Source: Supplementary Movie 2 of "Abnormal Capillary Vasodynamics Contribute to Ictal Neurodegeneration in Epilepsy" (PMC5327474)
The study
The authors image blood flow in single capillaries of the living mouse brain, in epileptic and non-epileptic mice, and study the mural cells (cells on the vessel wall) beside them.

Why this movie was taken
It shows one hippocampal capillary together with labelled mural cells in an epileptic mouse. The movie caption says KO (Kv1.1 knockout); the legend of the matching figure says kainic-acid-treated, during seizure, so the model is unsure. Imaging is by dual-band confocal endomicroscopy through a thin fibre-optic bundle placed in the hippocampus. Green: 2MD fluorescein dextran in the blood serum, showing the vessel lumen. Red: 10 kD Alexa Fluor 647 dextran, injected into the tail vein 1-6 days earlier to label mural cells. Single view, recorded at 11.7 Hz; no clock is visible. The figure's scale bar is 5 µm; whether the small grey mark at the left edge is that bar is unsure. The dotted lines and the green bar at right are not explained.

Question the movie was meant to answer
Does the green signal along the capillary change over time, and if so, where relative to the red-labelled cells?

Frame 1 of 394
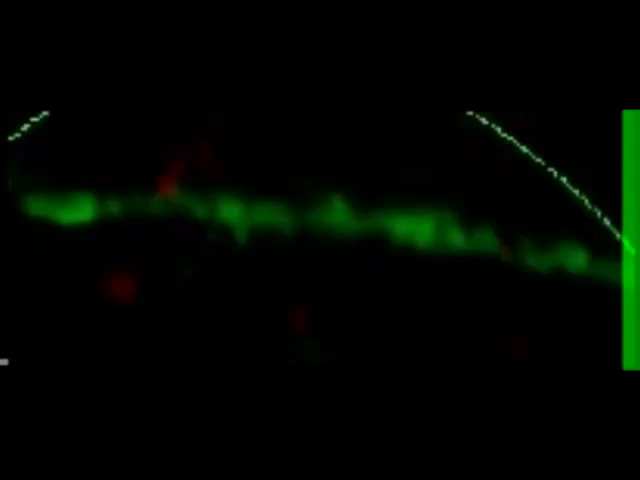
This is a single hippocampal capillary, an endothelial tube just wide enough for red cells to pass in single file, delivering oxygen and glucose to neurons whose demand climbs steeply in a seizure. Mural cells sit on its outer wall; on capillaries these are mostly pericytes. In other work pericytes can tighten or relax and so change capillary resistance, though how strongly and how fast is debated. The large fluorescein dextran stays in the plasma and reports perfused lumen, while red cells exclude it. The Alexa 647 dextran, taken up days earlier, marks probable mural cells. The experiment asks whether plasma filling changes over time, and whether it does so beside these cells.

At the outset the capillary is open to plasma along most of its visible length, but filling is uneven. The lumen is thin and dim beside the labelled cell touching its upper wall, and dims again farther along, near a much fainter labelled spot. Other labelled bodies lie away from this vessel, perhaps on capillaries out of focus. The dim stretches could be mural constriction, red cells displacing plasma, or vessel leaving the focal plane. One frame shows neither flow nor its direction; freely moving red cells would probably shift between frames, whereas a constriction or stalled cell would persist.

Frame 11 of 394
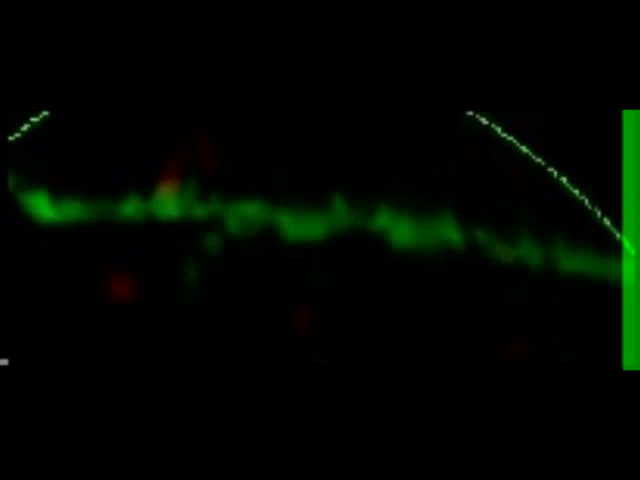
Blood is moving through this capillary, so part of the uneven filling is passing traffic. In under a second the fluorescein-filled stretches break up and re-form in different places, while the labelled mural cells stay put. The lumen directly beneath the wall-attached cell, dim at the start, soon fills with plasma, thins again and is bright by the end. That is probably too fast and too reversible for mural contraction and relaxation, and fits red cells displacing plasma as they pass, though small focus shifts could add to it. The dimness there was therefore not a fixed narrowing, as the first frame left possible.

Two stretches stay relatively poor in plasma: one just beside that cell, toward the brightly filled end, and one at the fainter labelled spot. A lasting narrowing remains possible at either, as does vessel lying out of focus. Faint plasma signal also appears below the capillary, perhaps a side branch filling. Flow direction remains unclear.

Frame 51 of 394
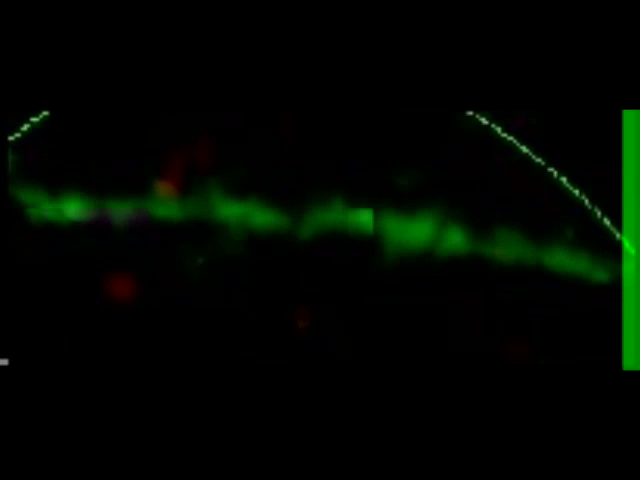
Over these roughly 1.4 seconds the capillary stays perfused, with no lasting block and no trend toward narrowing. Plasma keeps re-sorting along the lumen: the middle stretch joins into a nearly continuous column, then breaks into segments again, as expected if red cells pass singly or in clusters. Early on, one bright plasma plug can be followed in steps from just past the wall-attached mural cell, along the middle stretch and toward the fainter labelled spot, within about 0.3 s. Blood therefore probably flows from the brightly filled end, past this cell, toward the fainter spot. The abrupt gap seen at the end has a square compression edge, so it should not be read as a blockage.

The two suspect sites begin to differ. Beside the wall-attached mural cell, toward the brightly filled end, the plasma column repeatedly thins or breaks even though the gap shifts and sometimes shortens. This fits a narrow segment that red cells nearly fill, perhaps held by mural tone, but a dip out of focus would look similar. At the fainter labelled spot, plasma fills in at times, which argues against a fixed, complete closure there.

The faint signal below the capillary recurs in one place, supporting an intermittently filled or partly out-of-focus branch.

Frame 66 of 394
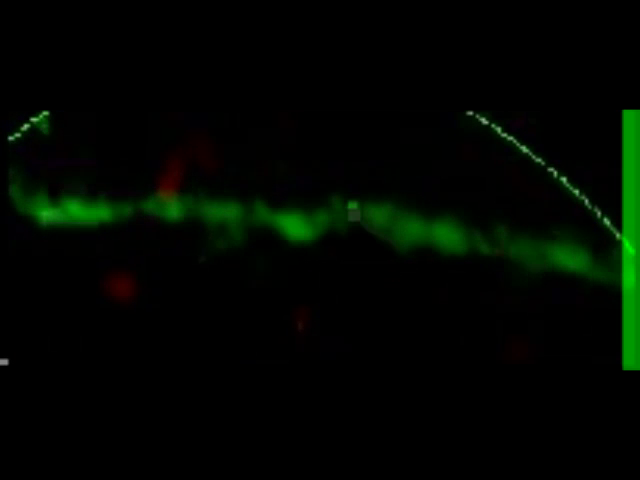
Red cells and plasma keep trading places in this capillary over about half a second, and perfusion continues without a lasting block. Plasma gaps open, close and reappear along the middle stretch while the labelled mural cells hold position.

The informative site is beside the wall-attached mural cell, toward the brightly filled end. Plasma bridges it in a nearly continuous column partway through, then it breaks and is thin or interrupted again by the end. This weakens both a fixed closure and a vessel lying permanently out of focus. A lumen that is somewhat narrow, so that each passing red cell displaces most of its plasma, remains plausible, but changes this fast need no mural contraction. Plasma signal overlapping the cell's foot also fades, though that is within the usual fluctuation.

Near the fainter labelled spot, plasma stays comparatively sparse and patchy. The signal below the capillary recurs in place, again consistent with a branch. No single slug can be followed here, so these shifts neither add to nor weaken the flow direction read earlier.

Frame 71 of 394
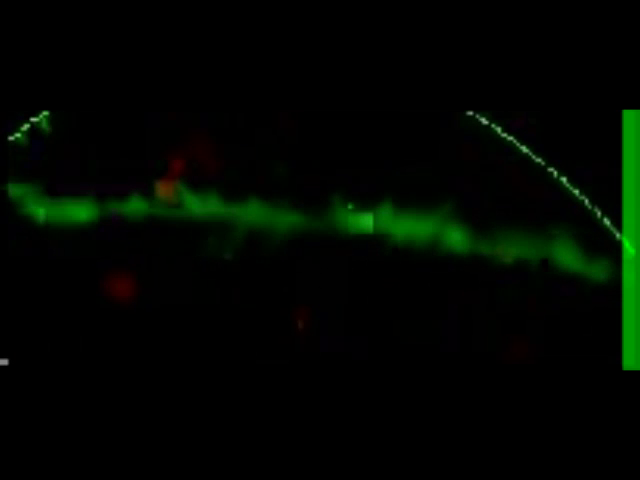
Red cells probably shift along the capillary in less than 0.2 s, replacing plasma in one stretch as another refills. In the middle of the vessel, the weakly filled gap closes with plasma, then the bright plug on its side nearer the wall-attached mural cell fades, leaving a new thin stretch there. The depleted region now lies closer to that cell, against the flow read from the earlier moving plug. It is therefore more likely the next red cells arriving behind the plug than the same gap moving back. The square edge of the refilled patch is compression, so its width is unreliable.

Beneath the wall-attached cell, the plasma pocket gives way to a thin but nearly continuous thread running past it on both sides. Plasma squeezed around a passing red cell could look like this, as could a narrower lumen; it would have to persist through several refills to suggest mural constriction. The cell's foot stays put, and its changed brightness and blocky outline are not evidence of contraction.

Near the fainter labelled spot, plasma becomes more continuous, further arguing against a fixed closure.

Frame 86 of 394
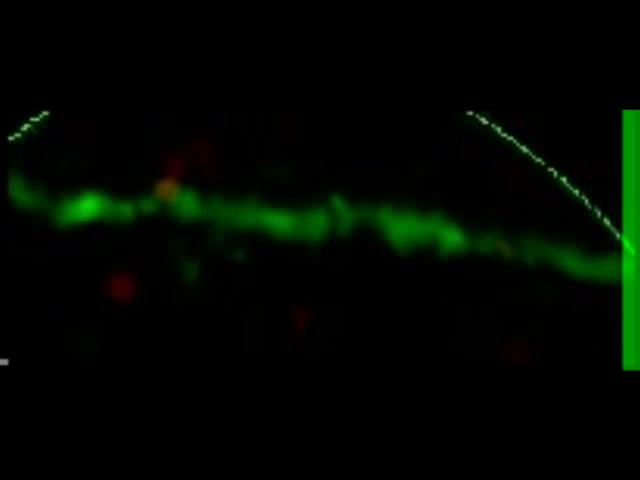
Red cells probably keep displacing plasma in short slugs over about half a second, and the capillary stays perfused. The thin thread under the wall-attached mural cell does not last: the lumen there breaks, refills thinly, then carries plasma again. That argues against a sustained constriction starting at that moment.

The suspect stretch beside this cell, toward the brightly filled end, briefly fills with a broad column almost up to the cell, then divides into short beads. A fixed, severe narrowing is therefore less likely, although a mild one that squeezes red cells into single file remains possible. By the end, a compact plasma slug sits here while the vessel beyond it, away from the cell, is depleted. Such a slug would be on its way toward the cell if flow keeps the direction seen earlier.

Near the fainter labelled spot, plasma fills partway through but ends thin again, making this the more consistently sparse site. The signal below the capillary returns, still consistent with a branch.

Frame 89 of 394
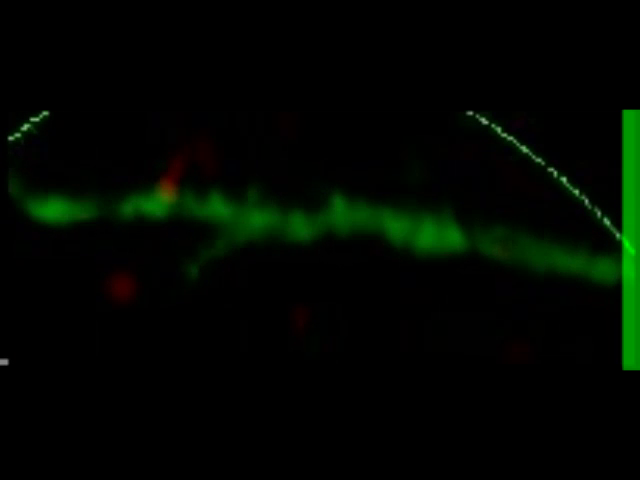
The side branch now declares itself. Within about a tenth of a second, plasma links the recurring signal below the capillary to the main lumen through a slanting arm, which joins just past the wall-attached mural cell, on the side toward the fainter labelled spot. This supports a capillary junction, where red cells and plasma can divide or merge. The mural cell's process also looks sharper at the same moment, so a slight focus shift may have helped reveal the arm.

The compact plasma slug that sat beside that mural cell probably moves on beneath it: plasma directly under the cell broadens as the slug leaves, and another slug takes a place farther back, toward the brightly filled end, with a dark gap between them. A red cell probably occupies that gap. The lumen under the cell is therefore filling, not constricting. A shift toward and past the cell agrees with the flow direction read from the earlier moving plug.

Plasma also becomes more continuous past the fainter spot, leaving a dim notch just before it. The last two frames hardly differ, so most of this change came earlier in the interval.

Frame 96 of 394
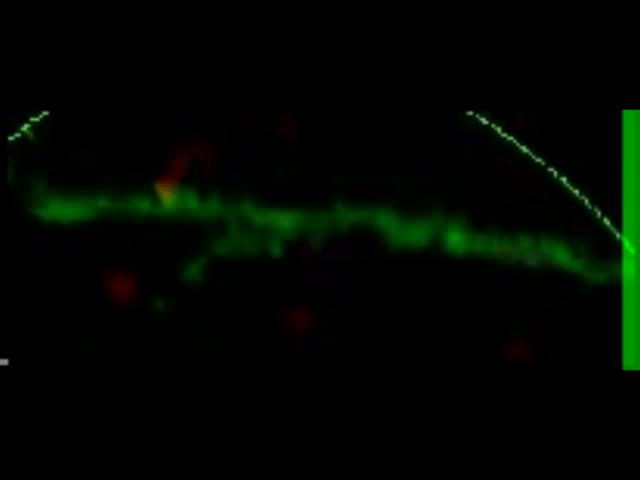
The side branch loses its plasma almost at once and stays nearly dark for as long as this stretch of recording lasts, about 0.2 s. The capillary itself stays perfused: beside the wall-attached mural cell, toward the brightly filled end, the plasma gap is beaded and reopens, again consistent with passing red cells in a narrow segment, while the dim notch before the fainter labelled spot holds its position. A local narrowing is possible there, though plasma has filled this stretch before.

The last frame belongs to another stretch of recording, because the plasma pattern and the labelled cells away from the vessel all change in a single step. How much time was left out is not shown. In this later stretch the branch holds plasma as a broad arm with a separate spot farther out, toward the labelled cell below the capillary, and the main lumen is thinner and dimmer along much of its length. The branch was therefore better filled at this later moment, but the frames do not show how it refilled or whether the main lumen narrowed gradually. The thinning is not confined to labelled cells, so it is poor evidence for mural constriction.

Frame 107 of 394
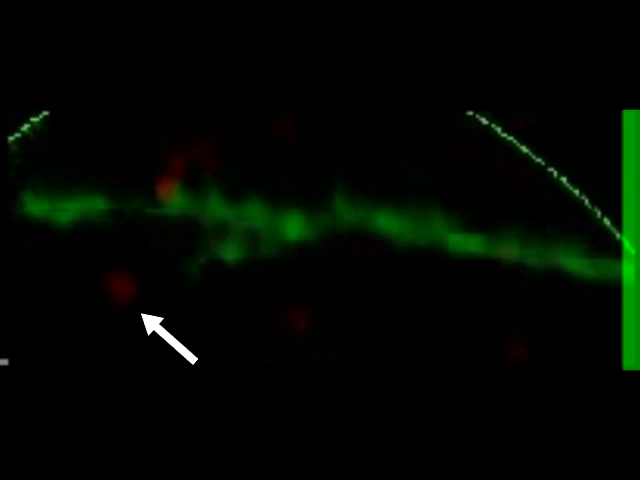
The side branch loses its plasma from the far end inward. It starts as an arm with a separate spot lying toward the labelled cell below the capillary. The spot goes first, the arm then fades, and after about a quarter of a second only a faint stub remains, slightly recovered at the end. The labelled cells stay about equally bright, so a focus shift explains this less well than red cells filling the branch or its inflow falling.

The arrow, added by the authors, points to that labelled cell. It lies in line with the branch, so it may sit on the branch wall rather than on an unrelated vessel, as I first suggested. Constriction there is a possibility, but the branch has dimmed and refilled before.

At the junction, a broad plasma plug breaks up around dark patches, probably red cells. Beside the wall-attached mural cell, the gap closes, then reopens and lasts through roughly the final tenth of a second, while the end beyond it refills. The main capillary remains open elsewhere.

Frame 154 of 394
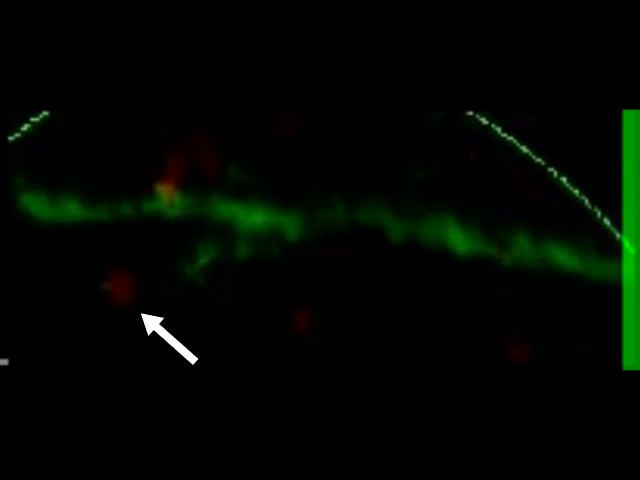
The side branch stays incompletely perfused over these 1.6 seconds: plasma keeps reaching its stub near the junction, but the stretch from there to the arrowed labelled cell and beyond remains dark throughout. That far stretch carried no plasma in the opening seconds either. A stalled red cell or a narrowing near this probable mural cell is plausible, though a branch dipping out of focus could look the same. The stub's plasma becomes a curved crescent midway, perhaps wrapping a red cell, then straightens. The faint specks at the arrowed cell's edge are no stronger than specks elsewhere in the tissue, so they are not evidence of open lumen.

The main capillary stays perfused. A plasma plug moves from the wall-attached mural cell through the junction and on toward the fainter labelled spot within about half a second, confirming that flow direction, and a new sparse stretch opens just past the junction. Beside the wall-attached mural cell, toward the brightly filled end, plasma is mostly beads or a thin thread, at about half its level in the opening recording. This favours a mildly narrow segment or weaker inflow through this limb, but no progressive constriction is visible.

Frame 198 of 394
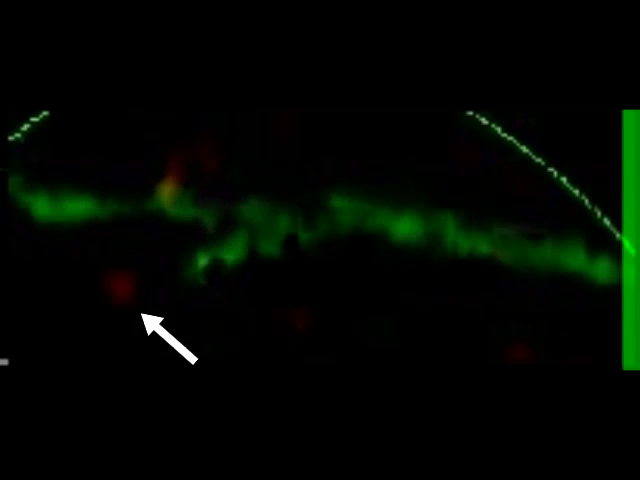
Over these 1.5 seconds the side branch stays cut off beyond its stub, although plasma keeps reaching the stub itself. The stub thins and fades about a third of the way through, then refills and ends brighter and broader, yet its plasma always stops at about the same point, short of the arrowed labelled cell. A stationary limit behind a well-filled stub fits a stalled red cell or a narrowing there, possibly set by this probable mural cell. Because blood in the main vessel runs past this opening, the stub may be a dead end that plasma enters only from the junction. A general loss of focus is less likely, but the branch may still dive out of plane.

At the junction, dark patches probably mark red cells crossing; one separates the stub from plasma under the wall-attached cell late on. Beside that cell, plasma still forms only beads, a thin thread or a gap, without progressive narrowing. The main capillary beyond the junction stays perfused.

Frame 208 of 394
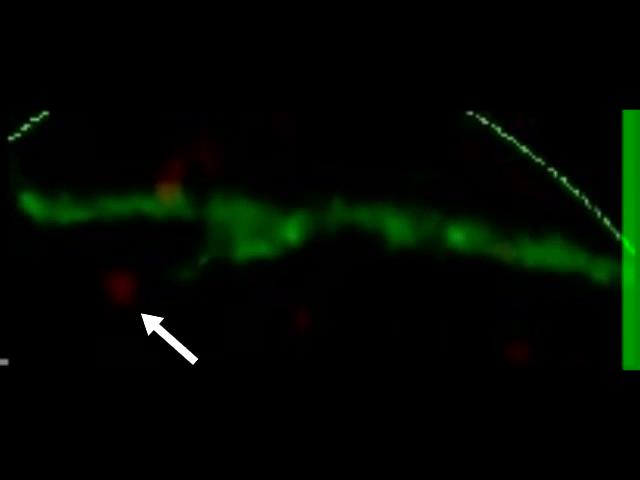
The branch and the main lumen trade plasma at the junction over this third of a second. The stub starts well filled, then drains steadily over about the last quarter of a second to a faint remnant, while plasma beside the wall-attached mural cell more than doubles and the junction becomes a broad plasma pool. The arrowed labelled cell does not change, and plasma never reaches it. Red cells crowding the stub could cause this, but the opposite changes in the two limbs also fit a shift in the balance of inflow; a focus dip would not brighten one limb while dimming the other. The plasma limit I called stationary can therefore retreat, so it is not a fixed plug edge, but blockage farther along remains possible.

Just before the pool forms, a small dark oval ringed by plasma sits in the junction, probably a red cell crossing.

Beside the wall-attached mural cell, toward the brightly filled end, plasma now forms a nearly continuous, fairly even column right up to the cell. This weakens my reading of a persistently narrow segment; traffic explains much of the earlier beading.

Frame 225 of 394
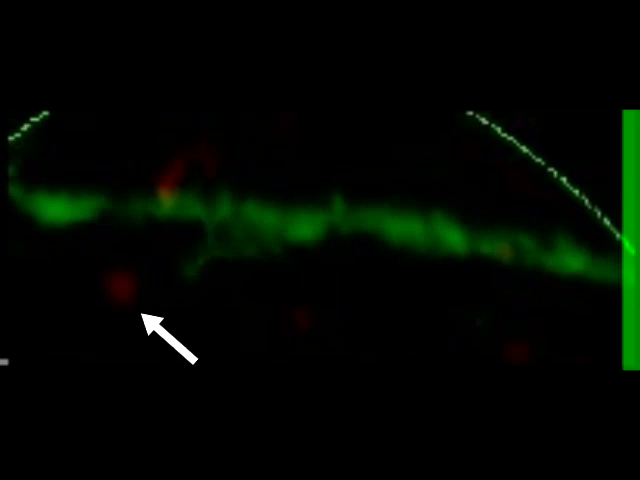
The side branch recovers plasma only as a thread, so its mouth is probably crowded with red cells rather than freely perfused. About 0.2 s in, the junction pool narrows to a wedge and a fine line of plasma runs along the branch's lower side, ending in a small hook or fork. A dark patch then lies between this thread and the main lumen, as if plasma were squeezing around a red cell. The forked tip could be plasma curving around another cell held farther in. By the end, the branch mouth holds only diffuse, dim plasma while the main lumen beside it keeps a bright plug. Plasma still stops short of the arrowed labelled cell, so a stall or narrowing there remains possible but unproven.

Beside the wall-attached mural cell, toward the brightly filled end, the even column breaks, is thinly bridged, then becomes a longer faint stretch. I discounted a mild narrowing there too readily: sparse plasma keeps recurring at this site. The rest of the capillary stays perfused.

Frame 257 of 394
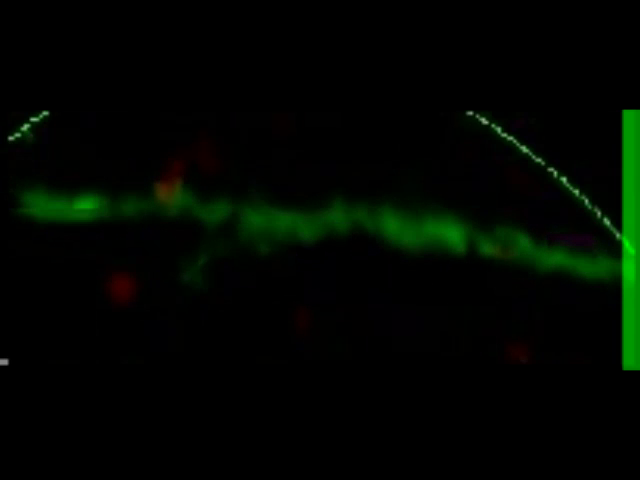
The side branch looks stalled rather than empty. Over this 1.1 s, plasma keeps a small pocket at its outer tip, at nearly the same place short of the labelled cell the arrow marked, while the connection back to the main lumen repeatedly thins and re-forms. The pocket becomes a diffuse arc early on, then compact, and ends forked again. Through-flow would probably have carried plasma past this point, so a lodged red cell or a narrowing between pocket and cell is plausible; the branch leaving focus there remains an alternative. The labelled cell itself does not change. The forked tip I linked to plasma curving around a cell recurs in place, so any such cell is probably not advancing.

The main capillary keeps flowing. A sharp plasma gap opens past the junction and is refilled within about 0.2 s, as expected for passing red cells. Beside the wall-attached mural cell, plasma briefly forms a thin continuous column, then breaks and returns only faintly, again without progressive narrowing.

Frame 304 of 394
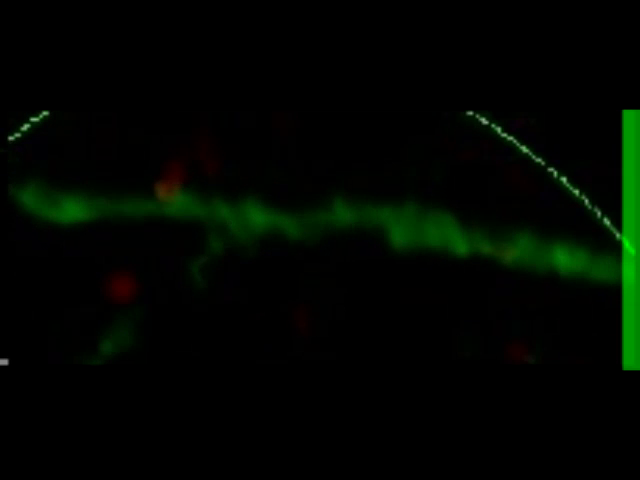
The side branch first empties, then begins to refill from its far end. About 0.7 s into this 1.6 s interval its inner arm fades almost completely and stays dark for roughly half a second, leaving only the main capillary filled, before a thin forked thread returns. Calling the branch stalled was too firm. In the last 0.2 s, plasma enters from the edge of the field on the far side of the labelled cell the arrow marked, and its front advances toward that cell. The stretch between the cell and the inner thread is still dark. Plasma arriving from outside means the branch is probably fed from that far end and had been obstructed upstream or near this cell, so inflow there now resumes. Release of a constriction by this probable mural cell or escape of a stalled blood cell could do this, as could higher pressure upstream. A vessel drifting into focus explains a travelling front less well: the labelled cells only dim slightly and do not move.

Before it vanishes, the inner arm's plasma arches around a dark patch, possibly a red cell.

Beside the wall-attached mural cell, plasma breaks up and finally forms a thin continuous column, narrower than the lumen on either side, again favouring a mild narrowing without closure. The main capillary stays perfused.

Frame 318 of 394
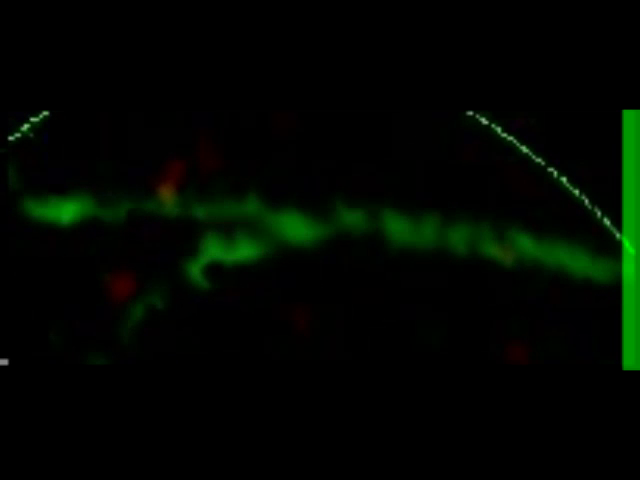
Plasma now sweeps through the side branch toward the junction, reopening the whole vessel in about half a second. The front that entered at the far end runs up alongside the labelled cell the arrow marked, passes it within 0.1 s, and by the middle of the interval beads bridge the dark stretch to the inner hook. The inner arm then brightens about fivefold, from a thin thread to a broad plasma column. This order shows that the branch feeds the junction and is not a side exit from it, and that the earlier stub was plasma backing into a blind end. The dark stretch by the arrowed cell was therefore closed or unfed lumen. The labelled cell does not visibly move or change shape, so the front alone cannot show that this cell relaxed; a stalled cell letting go or a block opening farther upstream would send the same front. Beading beside the cell suggests red cells squeezing through a lumen still narrow.

The hook at the arm's end curves around a dark notch in the same place, perhaps a lodged red cell or simply tissue beside a bend.

Meanwhile the main lumen under the wall-attached cell thins, and the column beside it breaks up, then returns as a faint thread. Flow arriving from the branch may hold back inflow through this limb where the two meet, so its thinning needs no contraction.

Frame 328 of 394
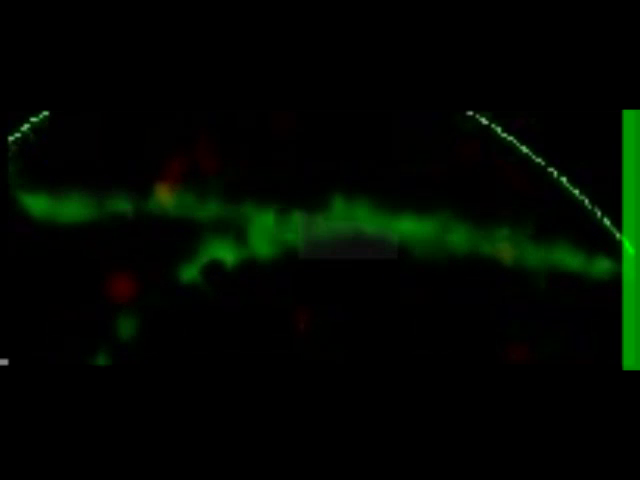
Plasma keeps passing the labelled cell the arrow marked in short packets travelling toward the junction, so the side branch is perfused rather than blocked there. Over this third of a second, one packet between that cell and the hook fades while a new compact packet appears on the far side of the cell, followed by another at the edge of the field. New packets keep arriving from the far end, so the outermost ones are the latest arrivals, not plasma that has moved outward. The cell stays steady, and red cells in a narrow lumen would explain the beading without any contraction.

Near the junction, the inner arm briefly separates from the main lumen, then rejoins. Its hook loses its lower prong, yet the dark notch stays put. In the main vessel just past the junction, a full-width plasma gap closes within about a tenth of a second, shrinks to a notch at the upper wall, then fills, as expected for red cells crossing.

Beside the wall-attached mural cell, the faint thread breaks and only a short bead returns, while plasma directly under the cell brightens.

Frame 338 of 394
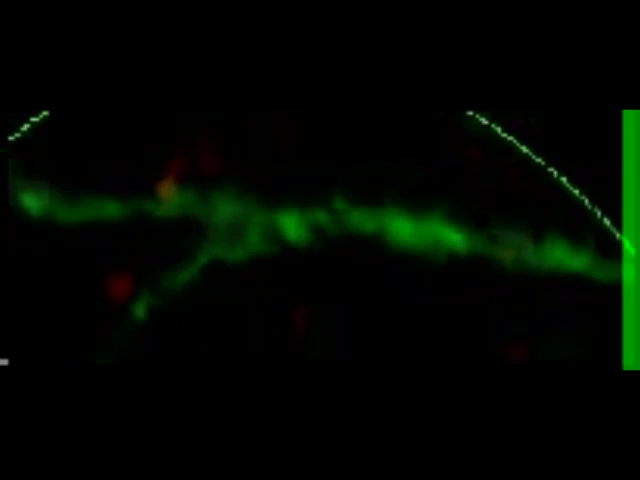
The side branch is now visible as an almost continuous lumen running past the labelled cell the arrow marked, the clearest evidence so far against a lasting block there. A plasma packet can be followed from the far side of that cell, past it, and into the inner arm within about a third of a second, so flow runs toward the junction. The inner arm first loses its outer tip, leaving a blunt, broad plasma pool at the junction; the arriving beads then bridge the gap, and by the end a thin thread links cell to junction with only a slight break. The cell does not visibly change, so red cells spaced along a narrow lumen explain this beading better than contraction and relaxation.

As the hook straightens, its dark notch opens into the surrounding dark tissue, so it was more likely tissue beside a bend than a lodged red cell.

Beside the wall-attached mural cell, plasma passes from beads to a thin, nearly continuous column, again showing no closure.

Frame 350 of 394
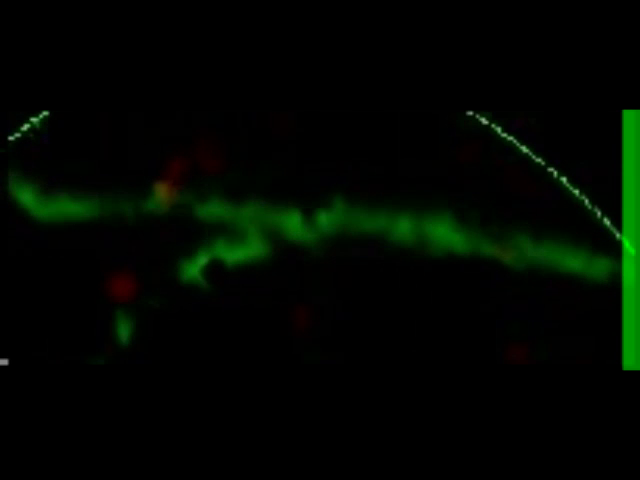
The side branch loses its continuous plasma thread but stays connected to its inner arm. Within about a tenth of a second the thread past the labelled cell the arrow marked breaks into beads, which dim to a faint strand. Meanwhile the inner arm refills and its hook returns around the same notch, which favours a fixed bend over a passing cell, and the junction fills into a broad plasma pool. Plasma already delivered is probably collecting in the arm and junction while red cells crowd the narrower stretch beside the cell. Nothing shows the labelled cell contracting.

The final frame repeats images from about 0.8 s earlier, so the compact packet beyond the cell, the dark wedge at the junction and the continuous gap seen there are not new events.

Beside the wall-attached mural cell, the thin column breaks into faint beads, so the sparse filling recurs there without evidence of contraction.

